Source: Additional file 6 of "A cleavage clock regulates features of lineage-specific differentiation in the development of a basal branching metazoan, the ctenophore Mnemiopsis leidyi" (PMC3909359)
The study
The authors stop cell division in early embryos with cytochalasin B, or block DNA synthesis, transcription or translation with other drugs, and ask whether and when two specialised cell types differentiate: comb cells, which carry large compound cilia, and light-producing photocytes. They also trace cell lineages with a dye.

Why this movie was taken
It is the untreated control, for comparison with movies of cleavage-arrested embryos. One live embryo, about 10-12 h after fertilization, is filmed in a single greyscale DIC panel; no fluorescent marker is shown. The structures of interest are the cilia of the comb cells. The methods give five to ten images per second for live comb cell imaging; the exact rate for this file is not stated. No clock or scale bar is visible in the two frames supplied. The orientation of the embryo is not stated for this movie.

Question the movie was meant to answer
In an untreated embryo of this age, where are comb cell cilia seen, what do they look like, and what, if anything, do they do over time?

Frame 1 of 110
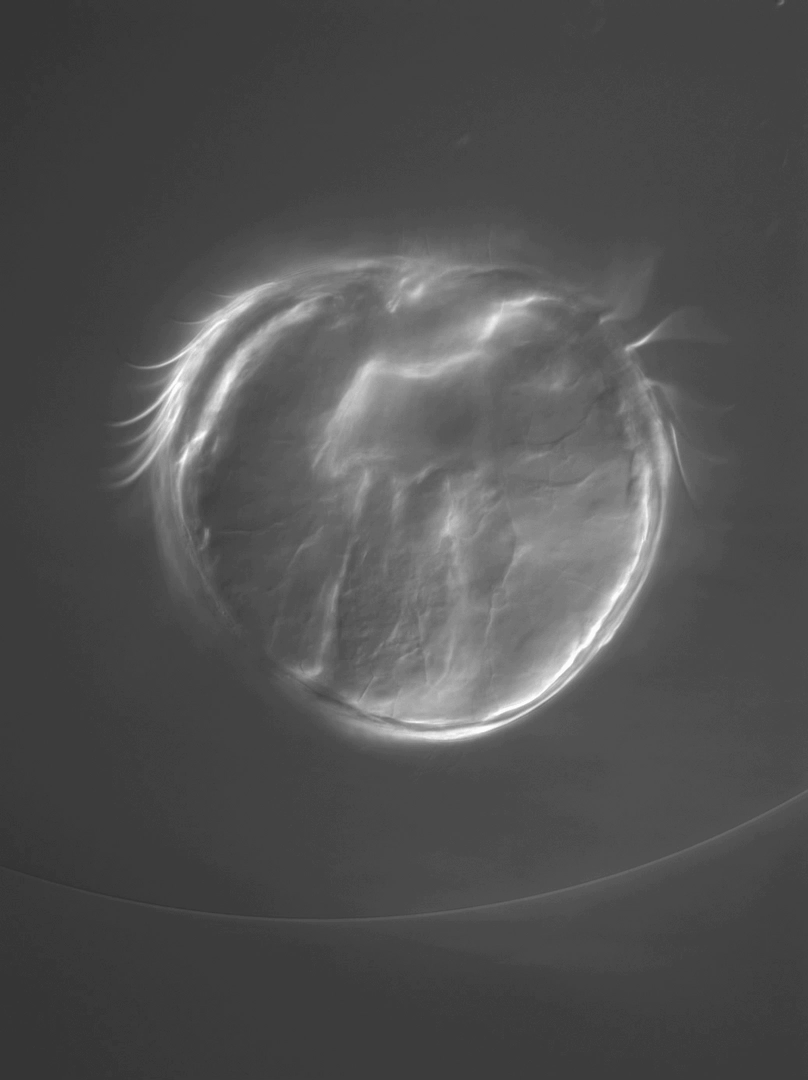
This is a live *Mnemiopsis* embryo 10-12 h after fertilization, still inside its egg envelope, probably the thin arc beyond the body. Near-parallel walls run inward from the end that bears no cilia, toward a paler central region. They match the deepening pharynx of normal embryos of this age, which forms from cells invaginating around the blastopore (PMC4021642), so that end is probably oral and the pale region probably developing gut. In ctenophores, comb cells bundle many motile 9+2 cilia into large compound cilia. Dynein-driven sliding of their microtubules bends each bundle as a unit, and the rows of plates later drive swimming.

The experiment asks whether this differentiation needs cell division or new DNA, RNA and protein. This untreated embryo sets the normal standard: cilia in restricted places, built by a dividing embryo.

Comb cells have already differentiated far enough to build long compound cilia, as expected because *Mnemiopsis* has working comb plates from about 9 h (PMC4021642). Several thick, curved, tapering bundles project from one flank and fewer from the opposite flank. Most tips point toward the presumed oral end, the usual resting direction of ctenophore plates, so the pole between the two groups is probably aboral. Faint fans beside the sparser group could be cilia moving during the exposure or lying out of focus; one frame cannot show whether they beat.

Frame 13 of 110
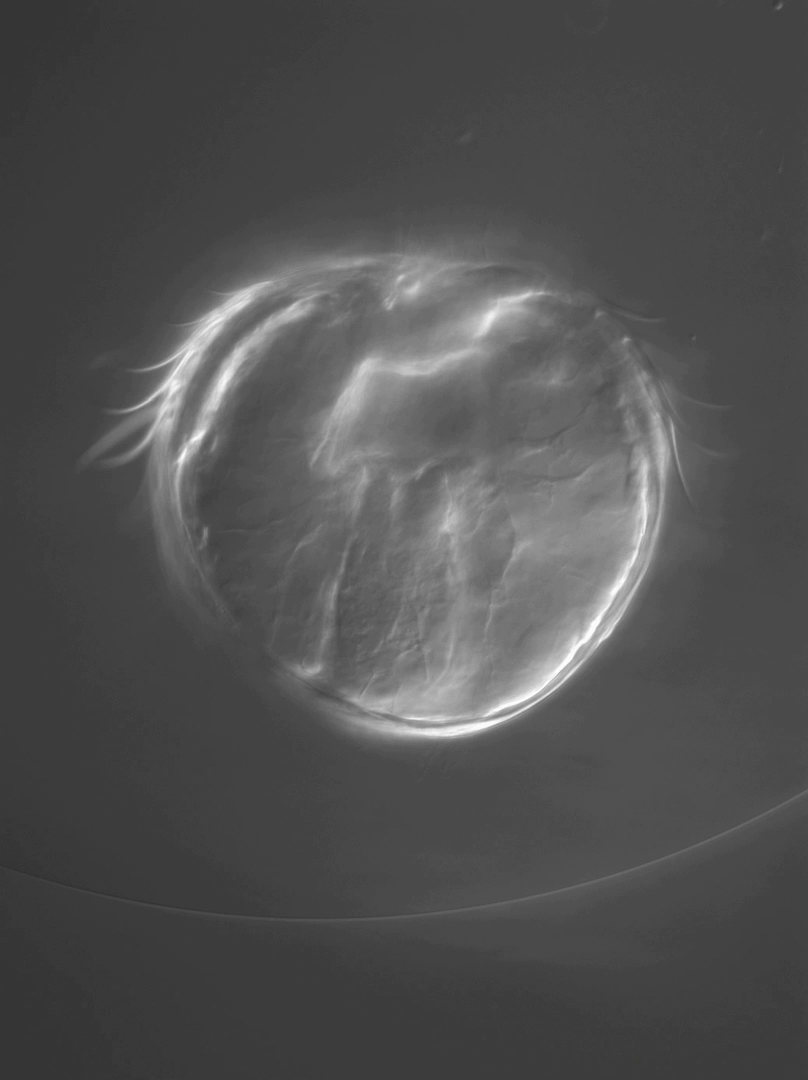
The comb cells are beating their compound cilia, so their motor machinery already works. Within a flank, bundles lie curved along the body, swing out nearly perpendicular with blurred tips, then return to the curved rest posture. The blur means that part of the swing is fast relative to the exposure, and it shows that the faint fans noted earlier were moving cilia. Each bundle swings as a unit, as expected if dynein bends its many coupled axonemes together.

The two flanks do not stay in step: the sparser group was in mid-swing at the start while the denser group lay at rest, both then swung once together, and the denser group beat through most of the rest of the interval while the sparser group lay mostly curved. In the current frame the denser group's bundles farthest from the presumed aboral pole are splayed and blurred while their neighbours look sharp, so the bundles do not all move at once. Sampling is too coarse to establish stroke direction, frequency or a metachronal wave.

The body rocks slightly inside the fixed envelope: while the denser group beats, its flank turns about two degrees away from the presumed aboral pole, then swings back. There is no visible swimming.

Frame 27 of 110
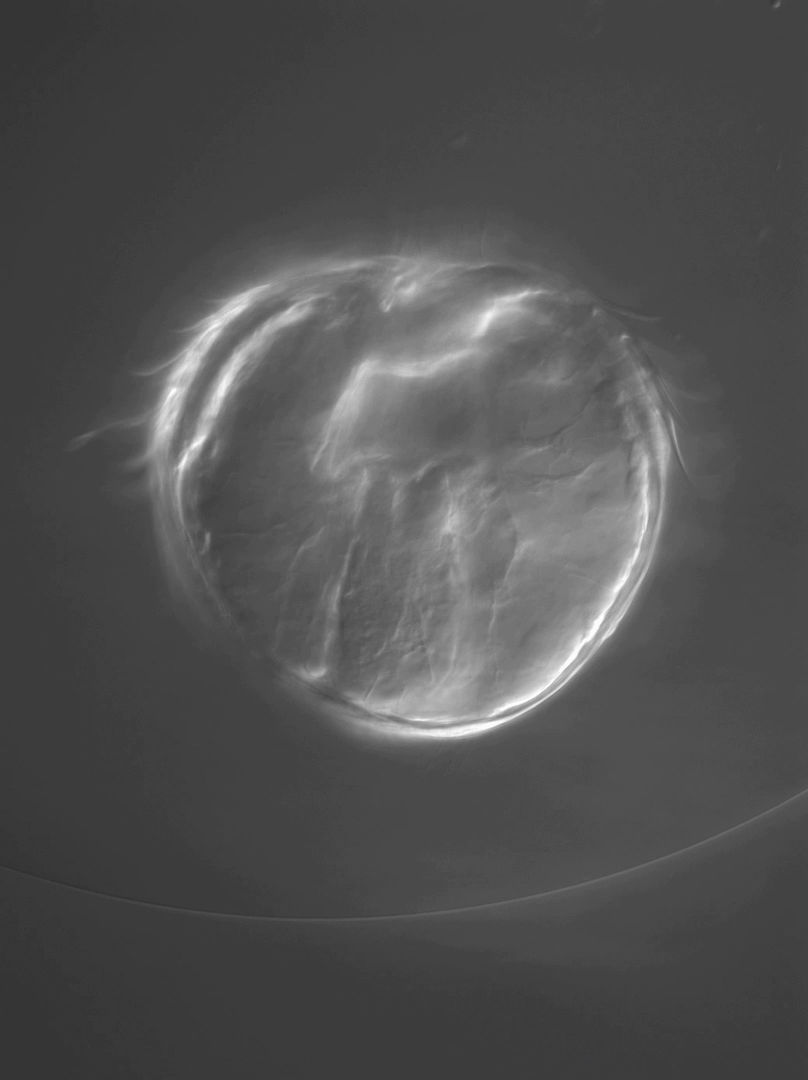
The comb cells keep beating with only momentary rests. The denser group regains its curved posture about twice, but is otherwise caught swinging or pressed low, and it is moving again in the current frame, where one bundle extends outward with a kinked shaft, its neighbours blurred. Such a kink probably reflects local microtubule sliding that bends one part of the bundle before another.

The sparser group first holds its curved rest, then swings over about five frames. Its tips are thrown toward the presumed aboral pole while the denser group lies low, settle, and one bundle then stands out again before rest returns. In ctenophores the power stroke normally goes aborally, so this agrees with the presumed polarity. Within the denser group, near and far bundles are often at different phases, but whole beats may fall between samples: comb plates of adult lobate ctenophores can beat at up to about 34 Hz (PMC10697607). The direction of any wave therefore cannot be read.

The body rocks by up to about two degrees and ends with the denser flank roughly one degree farther from the presumed aboral pole. The motion is ciliary, with no visible tissue contraction or swimming.

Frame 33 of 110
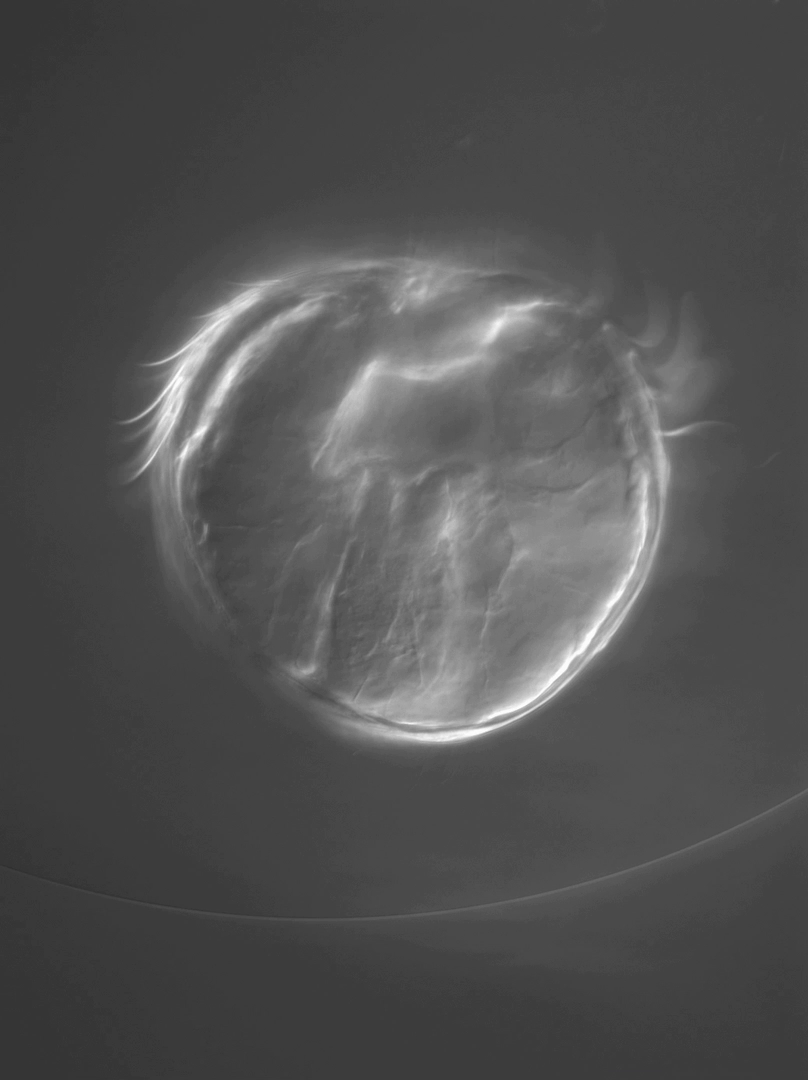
The comb cells on both flanks now fire a beat together, then part ways. After a shared rest, bundles on both sides swing at once, with tips thrown toward the presumed aboral pole, which again fits an aboral power stroke. The denser group is back in its curved rest posture one frame later and stays there, while the sparser group largely settles and then swings again in the current frame. The flanks can therefore coincide, but each keeps its own timing. In adult *Bolinopsis*, comb rows of each body quadrant can beat at separate frequencies (PMC10697607), and in *Mnemiopsis* balancer cilia in the apical organ adjust the rows during reorientation (PMC12912722); whether such control, or only local excitation, operates here is unknown.

The embryo turns about three degrees, carrying the denser flank toward the presumed aboral pole, much of it while only the sparser group strokes. Aborally directed power strokes there would push that flank the other way, so unequal thrust is the likely cause.

The denser group's activity fits within two frame intervals, roughly 0.2-0.4 s if this file keeps the stated capture rate. In the sparser group, bundles nearer the pole are blurred while the farthest one projects sharply, so neighbours occupy different phases of the stroke.

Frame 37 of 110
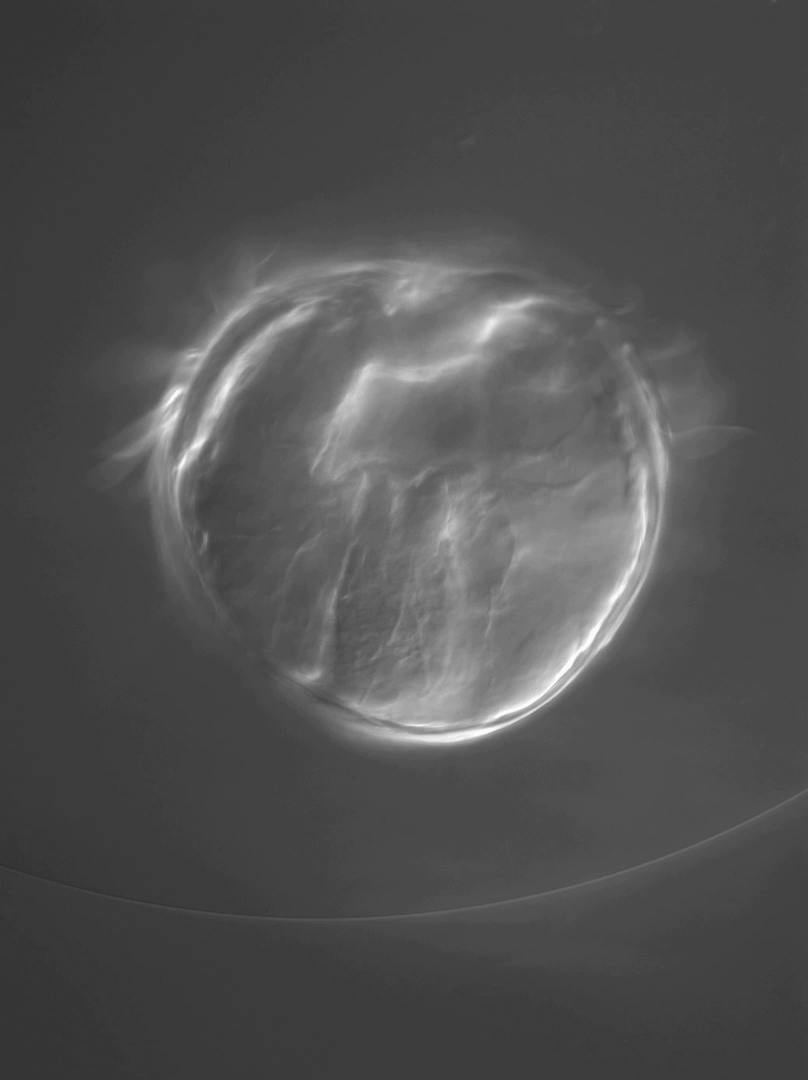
The two comb-cell groups run on separate programmes: the sparser group keeps beating while the denser group mostly rests, then fires. The sparser group's bundles swing out, drop back, stand out again with S-shaped shafts, lie low against the body, and are blurred once more in the current frame. This looks like a train of strokes, although its two-frame alternation could partly reflect sampling of a faster beat. The S-shape suggests that a bend is travelling along each bundle, with sliding active at different levels of the shaft.

The denser group holds its curved posture for several frames, apart from a slight shift in the bundles nearer the presumed aboral pole, then blurs along its length. Bundles nearer that pole now stand almost upright while the farthest still lean away from it, so neighbours differ in phase. In later ctenophores, calcium entry into comb-plate cilia controls the direction of beating; whether local differences in such excitation make one group fire while the other waits is a guess.

The body first continues about one degree in the same sense while only the sparser group strokes, then turns back about three degrees. The return begins as the sparser bundles drop low and continues as the denser group fires, so recoil and reversed thrust could both contribute.

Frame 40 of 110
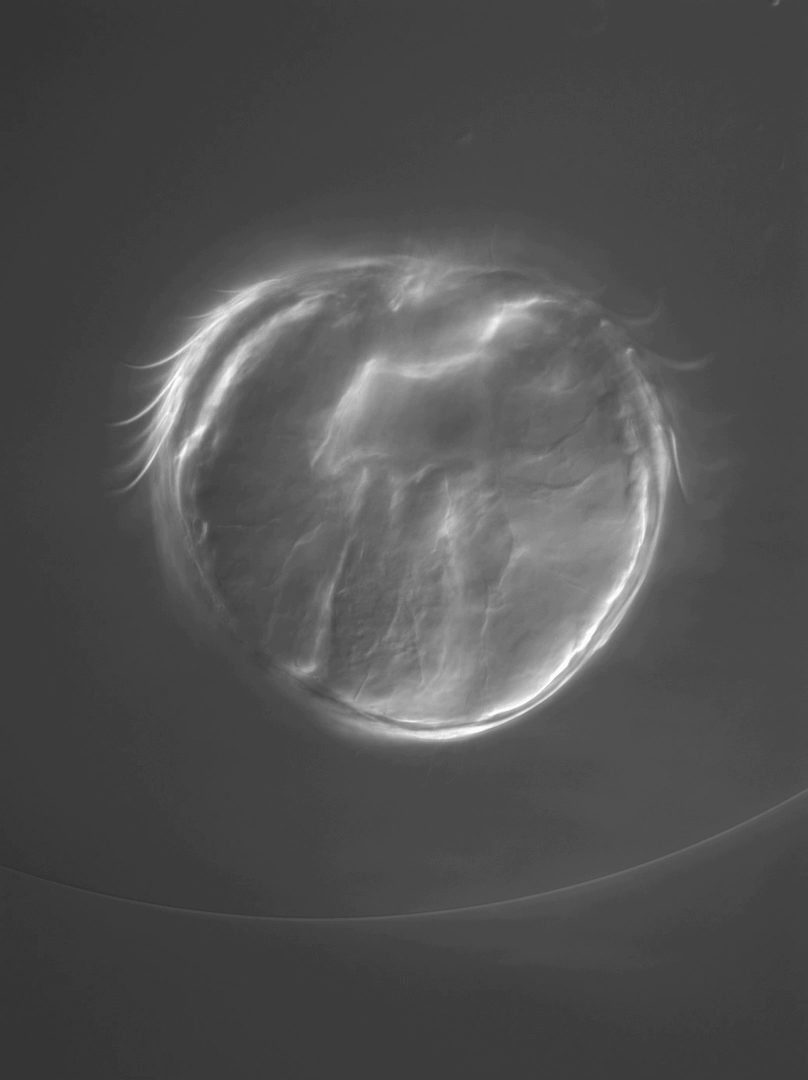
The denser comb-cell group completes its beat and returns to rest, its bundles settling at different times. Those nearer the presumed aboral pole drop low first, with only their basal shafts sharp, while the farthest still stand out, broad and blurred, one with a bent tip. Most then regain the curved posture with a faint bundle still extended at the far end, and finally all lie sharp and regularly spaced. This order would suit a wave travelling away from the pole, but one settling sampled at a few frames cannot establish it. In later ctenophores, water movement mechanically couples neighbouring plates; that could apply here but is untested.

Settling spans about three frames, so this bout outlasts the two-interval one noted earlier, though it may contain more than one stroke. The bent tip probably marks a bend moving up the shaft during recovery.

The sparser group also quiets: its bundles nearest the body surface settle, leaving only faint projections that may be moving or out of focus. Shared rest alone does not show that the flanks are linked.

As the denser group settles, the body turns about two degrees, carrying the denser flank back toward the pole.

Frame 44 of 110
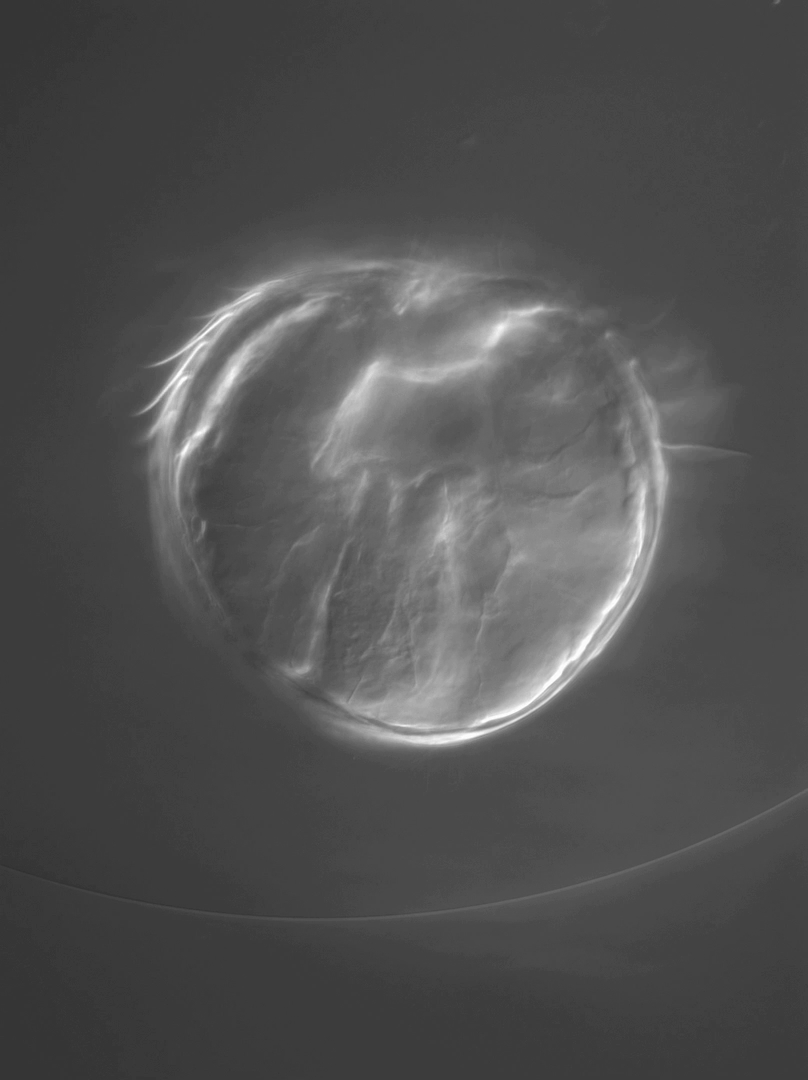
Both comb-cell groups leave their shared rest within one frame interval and beat again, the denser group probably more than once. One of its far bundles stands out while those nearer the presumed aboral pole lie low. One frame later the nearer bundles are blurred in mid-swing and the farthest has returned to a sharp, curved posture, then the pattern flips back. The two ends thus trade phases. Successive waves could do this, but the frame rate could hide extra beats, so neither the order nor the direction is secure.

By the current frame, the denser group's bundles are sharp but pressed closer to the body than in their earlier rest. This is probably late recovery rather than rest. In other ctenophores, plates bend close to the body as they return, lowering drag so that the power stroke gives net water flow.

The sparser group continues: tips first swing toward the presumed aboral pole, some shafts S-shaped, and now its farthest bundle stands straight out beside blurred neighbours. The flanks therefore start together but do not finish together.

The embryo also turns about two degrees, carrying the denser flank toward the pole. With both groups beating, no single flank can be named as the cause.

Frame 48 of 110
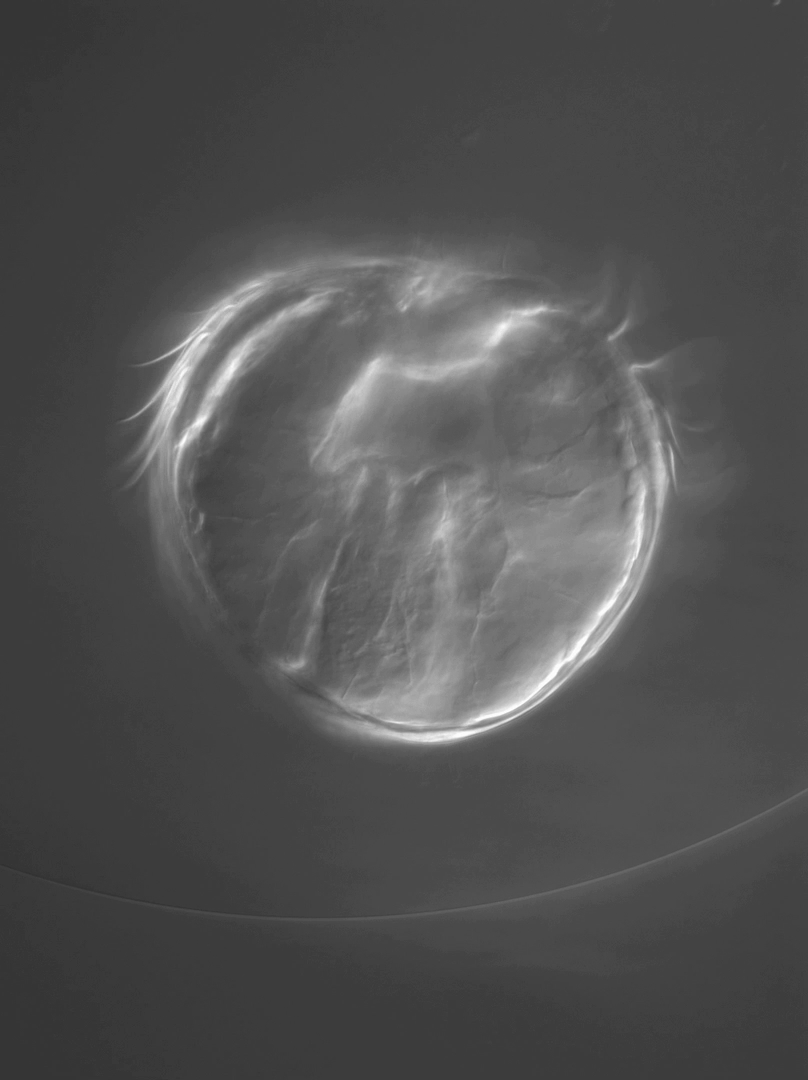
The denser comb-cell group fires one more beat and then falls quiet, while the sparser group keeps stroking, so excitation again ends at different times on the two flanks. From their low posture, the denser group's bundles nearer the presumed aboral pole swing out as a blurred fan while the farthest still lie against the body. One frame later all are curved and sharp, and they stay near that rest posture apart from slight tip shifts. The farthest bundles are never caught swinging, so this beat may have stayed near the pole or passed between samples.

In the sparser group, the farthest bundle first stands straight out, then lies sharp along the body while those nearer the pole project with S-shaped or hooked shafts. The ends thus exchange phases. The bends probably reflect microtubule sliding that differs along each axoneme bundle.

The embryo turns about another degree, carrying the denser flank toward the pole. Since the sparser group began its long run of strokes the turn has added up to about six degrees, with small reversals. Sustained thrust from that flank while the other often rests is the likely cause.

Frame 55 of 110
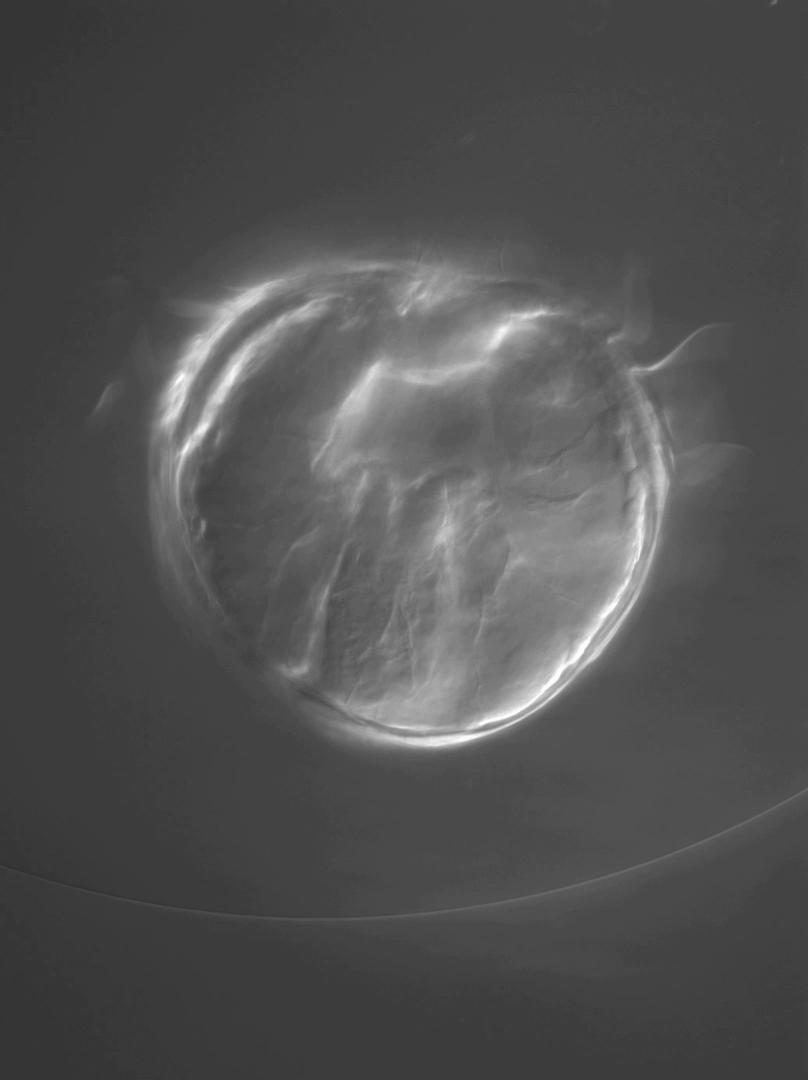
The denser comb-cell group goes from quiescence into a strong beat, while the sparser group keeps stroking with no clear rest. The denser group's earlier quiet was only a brief pause: its bundles blur once in a small swing, return to the curved posture, dip toward the body, then lie sharp and still. Within about one frame interval nearly all are then in motion, leaving bright bases against the comb cells and a faint fan near the presumed aboral pole. Farther along, one distal segment is sharp well off the body while its shaft is blurred away. That segment is probably passive or slow as active sliding bends the base first. Near-simultaneous blurring means a wave, if present, crossed the group too fast to resolve here.

The sparser group's bundles repeatedly trade places between low and erect, and one now extends as a long S beside blurred neighbours, fitting successive bends travelling along the shafts.

The embryo's turning follows which flank is beating. The denser flank shifts about one degree away from the pole at its small swing, more than two degrees toward the pole while it mostly rests and the sparser group strokes, then nearly two degrees away again as its strong beat begins. Aborally directed strokes on each flank would push in those senses.

